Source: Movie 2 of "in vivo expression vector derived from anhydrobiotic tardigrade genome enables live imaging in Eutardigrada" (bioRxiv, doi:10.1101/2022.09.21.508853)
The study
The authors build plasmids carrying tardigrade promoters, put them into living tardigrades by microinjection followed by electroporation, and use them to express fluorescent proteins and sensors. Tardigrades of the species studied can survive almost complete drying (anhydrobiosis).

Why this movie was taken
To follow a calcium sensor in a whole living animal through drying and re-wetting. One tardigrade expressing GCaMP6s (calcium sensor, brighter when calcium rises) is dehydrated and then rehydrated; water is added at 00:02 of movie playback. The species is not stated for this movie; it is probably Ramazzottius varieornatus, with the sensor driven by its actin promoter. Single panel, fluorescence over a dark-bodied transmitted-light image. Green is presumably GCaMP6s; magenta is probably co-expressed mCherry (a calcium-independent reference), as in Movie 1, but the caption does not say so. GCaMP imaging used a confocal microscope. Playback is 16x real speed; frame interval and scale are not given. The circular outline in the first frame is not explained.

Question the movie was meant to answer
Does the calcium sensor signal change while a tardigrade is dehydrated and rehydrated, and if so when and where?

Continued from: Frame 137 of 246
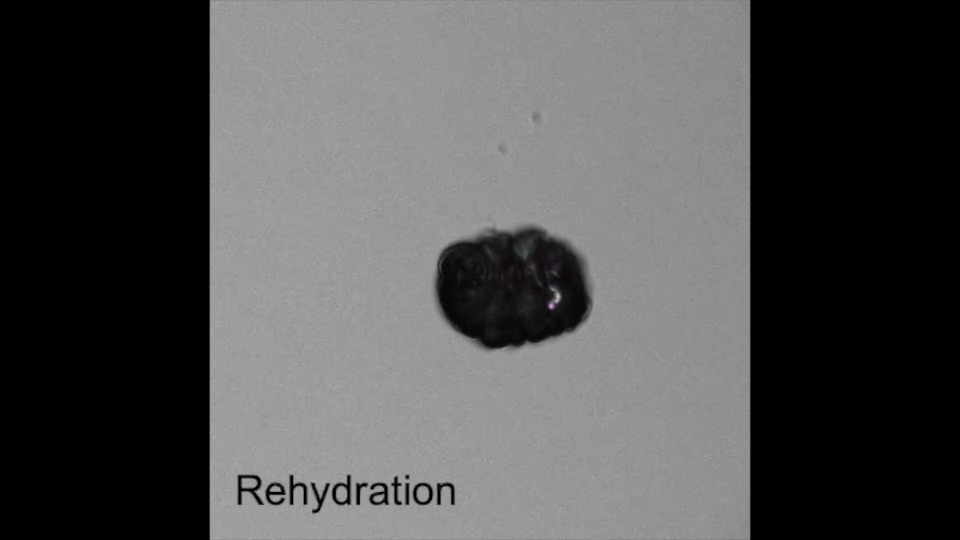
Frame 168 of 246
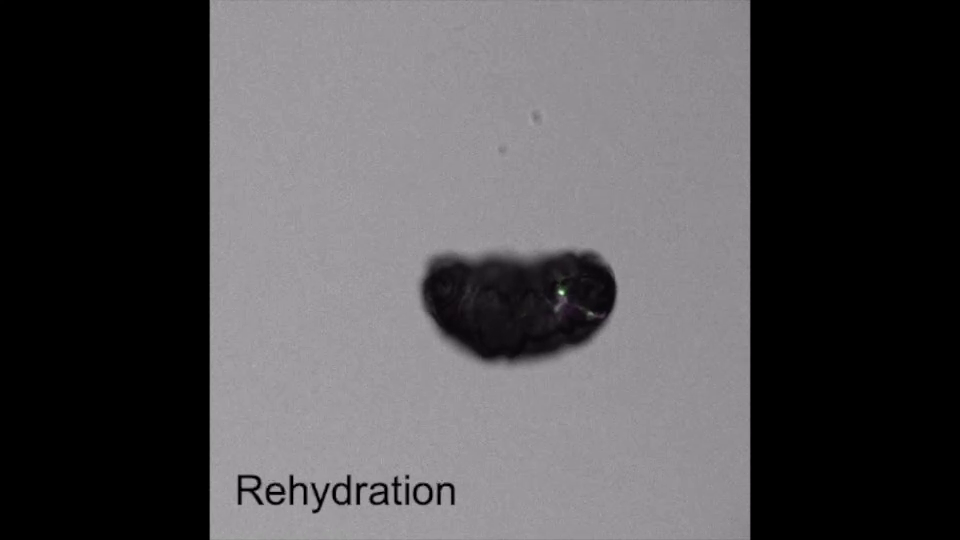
The tun is unfolding along its length, the clearest sign yet of recovery. Its body lengthens by about a quarter while apparent width falls by roughly 9%, steadily through most of the interval and stopping near the end. Water refilling the body cavity is probably pushing out telescoped folds as longitudinal muscles lengthen. The body also rolls and curves into an arc, which would explain the narrowing and the loss of the diffuse GCaMP flank area. The lengthening is smooth, but in the second half the trunk also rocks toward its concave side and back, by almost a tenth of body width within a few frames. Nearby specks stay still. Swelling alone should not reverse direction, so this may be the first muscle contraction, although fluid drift or a fold slipping free could also do it. No leg clearly extends.

The near-white end patch separates into a compact GCaMP-rich spot beside the probable mCherry tip. The spot brightens, then fades as a fine branch carrying both signals appears toward the body end. This looks like a stretched or unfolded cell, perhaps muscle, and makes my earlier idea of light leaking through less likely for that patch. The spot's brightening could be a local calcium rise, the first reasonable candidate during rehydration, but the reference tip also dims later, so movement through focus remains possible.

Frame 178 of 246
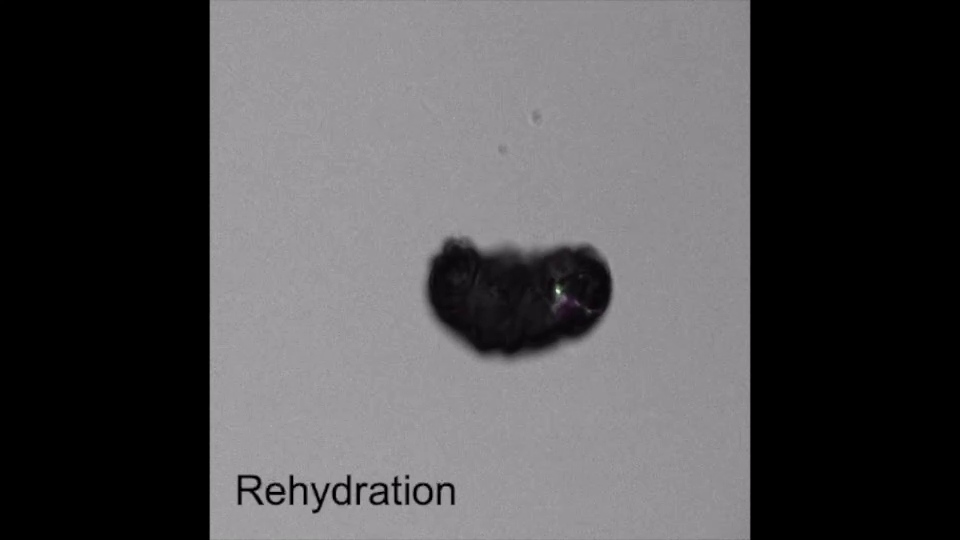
The tardigrade has very probably restarted its muscles. Lengthening has stopped and, after the brief rocking I saw before, a stronger bend follows: the unlabelled end lifts and folds toward the concave, probably ventral, side, and end-to-end span falls about 5%. The bend comes fastest early in the interval, while the whole body jerks one way and then back, and it slows by the end. Swelling alone should lengthen the body rather than shorten and reverse it, so longitudinal muscles pulling against refilled body fluid fit better, although water flow or sudden release of a stuck fold could contribute. A small lobed bulge emerges at the lifted end, perhaps a leg or part of the head or hind end; no claws are clear.

During the jerk, the compact GCaMP spot dims while a point on the fine branch brightens, then both reverse. The branch point is near white, suggesting that the reference rises too, so movement through focus explains this better than calcium. The spot remains at the end, with no body-wide calcium rise accompanying movement.

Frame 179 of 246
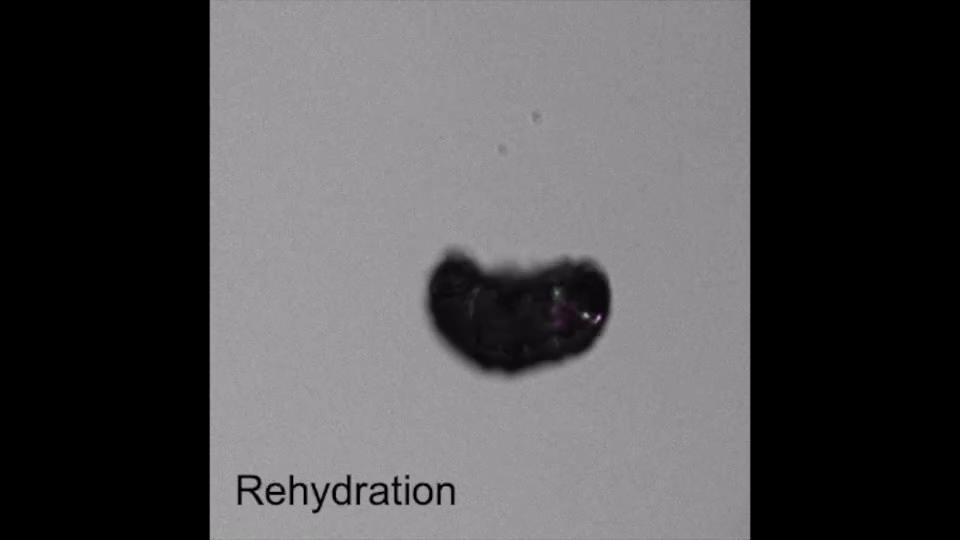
The tardigrade jerks again in a single step: its middle moves toward the convex side by about one-sixth of body width, while both ends lag behind, so the arc deepens. Body length and width barely change, so this is not swelling. Renewed longitudinal muscle shortening on the concave side is probable, but a push from water flow could also move the body; nearby specks do not move, though they may be stuck down. The labelled cells shift much less than the outline, and a pale fold appears near the unlabelled end, as expected if the trunk also rolls. The small bulge there blurs, so I still cannot call it a leg.

The compact GCaMP spot dims while two points on the branch brighten, near white and tinged with probable mCherry. This repeats the exchange seen during the last jerk, which strengthens the focus explanation and weakens a calcium one. Calcium pulses during these movements remain possible but undemonstrated.

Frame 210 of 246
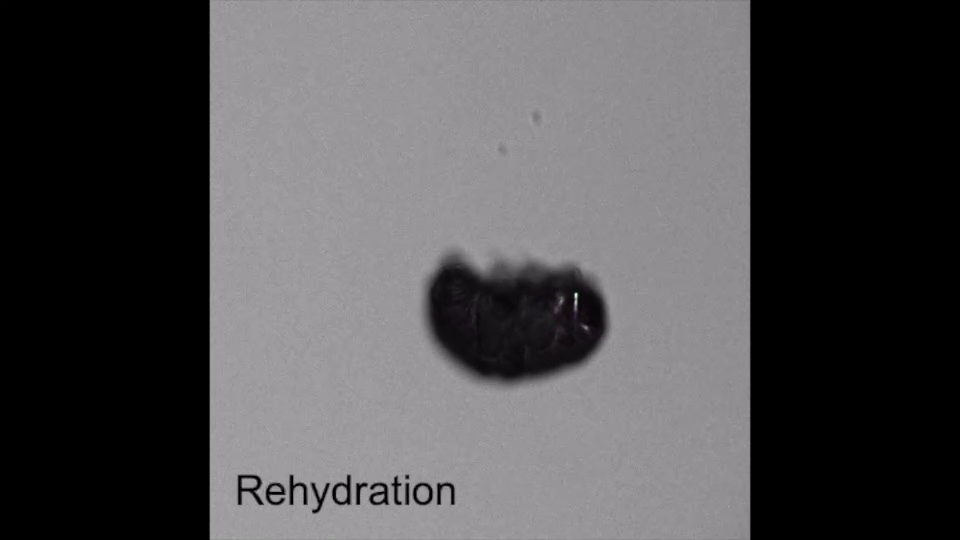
The tardigrade jerks once or twice more, then settles and slowly rolls while probably continuing to unfold its legs. Blurred lobes rise one beside another along the concave margin, joining the bulge at the unlabelled end. Their spacing fits a row of refilling leg stumps and supports calling this side ventral, though folded cuticle is possible and no full claws are resolved. Body length stays within about 2%, so the trunk is no longer lengthening appreciably. The slow change after the jerks could come from fluid pressure and rolling without further muscle contraction.

During the first jerk the branch points flare in GCaMP and reference together and then dim, which again points to cells passing through focus. In the labelled end, a thin, straight strand gradually emerges and extends toward the ventral side, resembling a single muscle cell stretched between its attachments. It carries GCaMP at its tip and appears near white along much of its length, probably with mCherry. Meanwhile, the compact GCaMP spot, neighbouring mCherry patch and earlier branch points fade. This gradual exchange in both signals favours cells turning through focus. A calcium rise in the strand remains possible, but no shared calcium response appears.

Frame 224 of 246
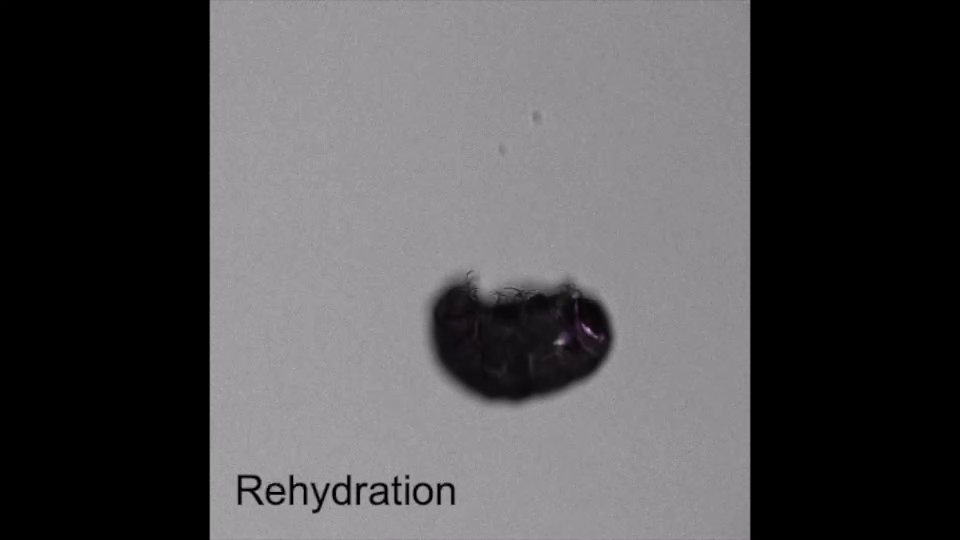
The tardigrade has its clawed legs out again, so recovery now includes limb unfolding as well as trunk swelling. Curved claws sharpen first near both ends of the concave margin, then in a cluster between them. They confirm that this side is ventral and that the blurred lobes were probably legs. The slow start fits rolling and fluid-driven eversion. Later, the trunk shifts toward its dorsal side by about one-sixth of body width while the specks stay still and its length barely changes. Muscle contraction or legs pushing could move it, but no clear stepping appears.

The GCaMP-rich tip of the strand dims late in the interval, while probable mCherry strengthens in the lower strand and a forked branch. The strand reaches toward a leg base, so it may be a leg muscle. Calcium could be falling there, but a near-white patch appears beside it during the same shift, so cells moving through focus still explain this better. No body-wide calcium rise accompanies leg emergence.

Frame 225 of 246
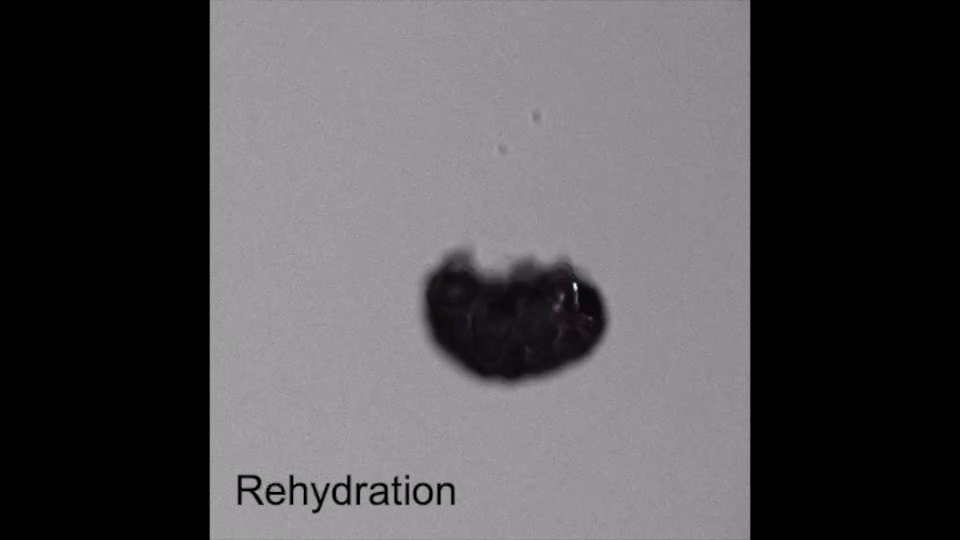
The tardigrade moves again in one quick step, almost certainly with working muscles. Its trunk swings back toward the ventral side by about one-sixth of body width, reversing the dorsal shift I described last, while body length barely changes and nearby specks stay put. Reversal is hard to explain by swelling. Leg and trunk muscles pushing and pulling in alternation fit better, although drifting water could contribute. The legs now stand out as blurred lobes and their claws are no longer resolved, so the animal has probably also rolled or lifted its legs out of focus.

The strand near the leg base, mainly probable mCherry before, becomes a short, bright, near-white strip, while its lower part and the fork fade. A larger gain in GCaMP than in the reference would fit a calcium rise in a contracting leg muscle. However, the strand looked much the same when the trunk last lay in this position, just before the dorsal shift, and the neighbouring labelled patch also breaks into small spots. A different portion of the cells rolling back into focus is therefore the better explanation, and this is only a weak calcium candidate. No body-wide rise appears.

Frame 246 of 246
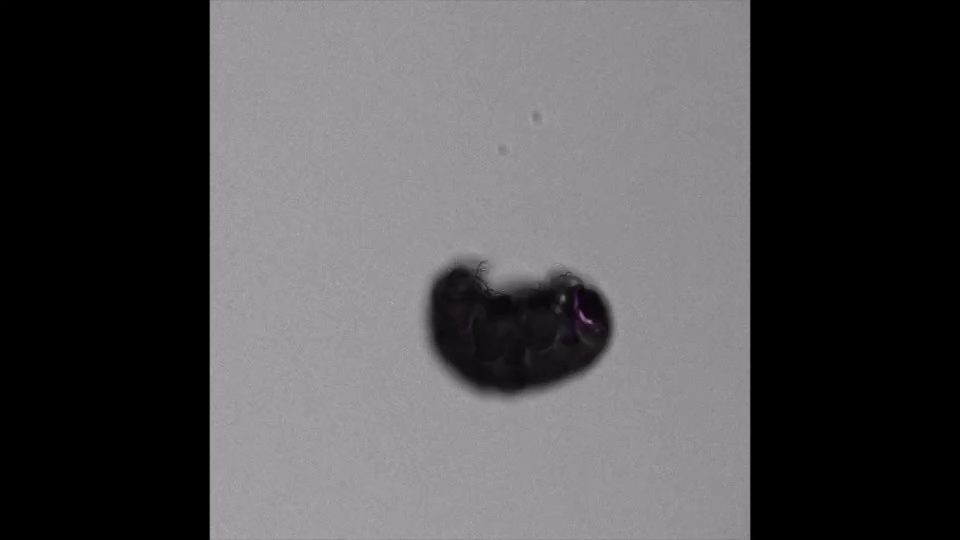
The rehydrated tardigrade is moving repeatedly under its own muscle power. Its trunk rocks dorsally and ventrally several times while the specks stay still and its length hardly changes, and curved claws come into view and shift along the ventral side. Repeated reversals with changing leg positions strengthen the case for alternating leg and trunk muscles over water drift. The animal still lies curled and does not walk away, so recovery is well advanced but not shown to be complete.

The near-white strip fades as a forked, probably mCherry-dominated strand appears near the same leg base, with a GCaMP-rich patch at one branch tip. The fork is brightest midway and again just before the end, each time the trunk lies dorsally, and it dims when the trunk swings back. Its visibility therefore follows body position more than a calcium cycle. Strong reference with little GCaMP fits low calcium, as in the authors' hydrated animal, where many cells show mainly mCherry until they become active. It could equally mean that this cell makes little sensor, and it cannot be traced to a cell in the GCaMP-rich tun. Sustained GCaMP brightening on drying remains the clearest change, and no body-wide rise is visible on rewetting.

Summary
The tardigrade moves by contracting single-cell muscles against its fluid-filled body cavity, so it needs water to hold its shape. Playback rate is not given, but the stated times of events in this movie and Movie 1 both fit 30 frames per second, making one frame about half a second of real time.

While its drop evaporates (frames 1–45), it curls and reopens repeatedly, so its muscles still work. As the last film closes around it (frames 45–76), it withdraws its legs and becomes a tun, probably through muscle contraction, water loss and surface tension. Passive drying shrinks it slightly more by frame 86. A blackout (frames 87–91) probably spans the water addition. The tun was without visible water for only about 10 seconds, so complete drying is not shown.

On rewetting, tissue buckled late in drying springs back (frame 100). The tun then shifts in small steps (101–106), swells (106–137) and lengthens by about a quarter (137–168), as expected if water refills the cavity and unfolds the trunk. A brief rocking at frames 158–164, then stronger bending through frame 179, probably marks muscle restart. Clawed legs are out by frame 224, and repeated rocking by frame 246 shows working muscles. The animal remains curled, so full recovery is not shown.

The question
Partly answered. In the wet animal, GCaMP flares for about a frame at a time in legs and leg bases (frames 4, 8, 10, 27, 36, 43, 47). As the last film goes, many spots and strands light up together, mostly toward the probable head end, and stay bright in the still tun (frames 64–86). After rewetting, GCaMP is lost from a flank spot (frame 112) and most tun signal is gone by frame 137. Later a strand shows mainly probable mCherry, but it cannot be matched to a cell in the tun.

These changes suggest high calcium when dry and lower calcium later, but do not prove it. The tun is no brighter at its peaks than the earlier leg flares, and its signal appears just as nearby specks come into focus. Imaging conditions also differ across the blackout, and the late signals follow body position. No body-wide rise appears on rewetting. Frames 137–168 offer a local candidate and frames 224–225 a weak one, and the blackout could hide a brief response.

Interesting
1. GCaMP in the tun persists without movement (frames 76–86), losing only about a fifth of its signal. Calcium may remain high after pumps slow, but concentrated sensor, altered pH or steady focus could also explain it. Confidence: low. Test: image in three dimensions, with mCherry ratios and a calcium-insensitive GCaMP mutant.

2. Recovery came quickly: possible rocking begins about 35 seconds after the image returns, while the body is still lengthening. Ramazzottius tuns kept dry for a week start moving after about 5 minutes (PMC11156355). Shorter or incomplete drying may leave less to rehydrate and repair. Confidence: low to moderate, because the frame rate is inferred and water contact unseen. Test: vary time spent dry and residual water, and time first movement.

3. The body shortens fastest as the water film closes (frames 60–70), so surface tension may help fold the tun. Muscle is probably needed too, since Richtersius with blocked muscles collapses and does not revive (PMC3877342). Confidence: low. Test: compare paralysed and active animals drying in films or in humid air without a closing water edge.

4. The reference signal is absent before frame 64, even in bright legs, and strongest at the end, whereas mCherry in Movie 1 is visible from the start. Hidden mCherry cells are the simplest explanation, but GCaMP can also turn red under blue light, more so at low oxygen (PMC4575167). Confidence: low. Test: image animals carrying GCaMP alone through the same cycle.

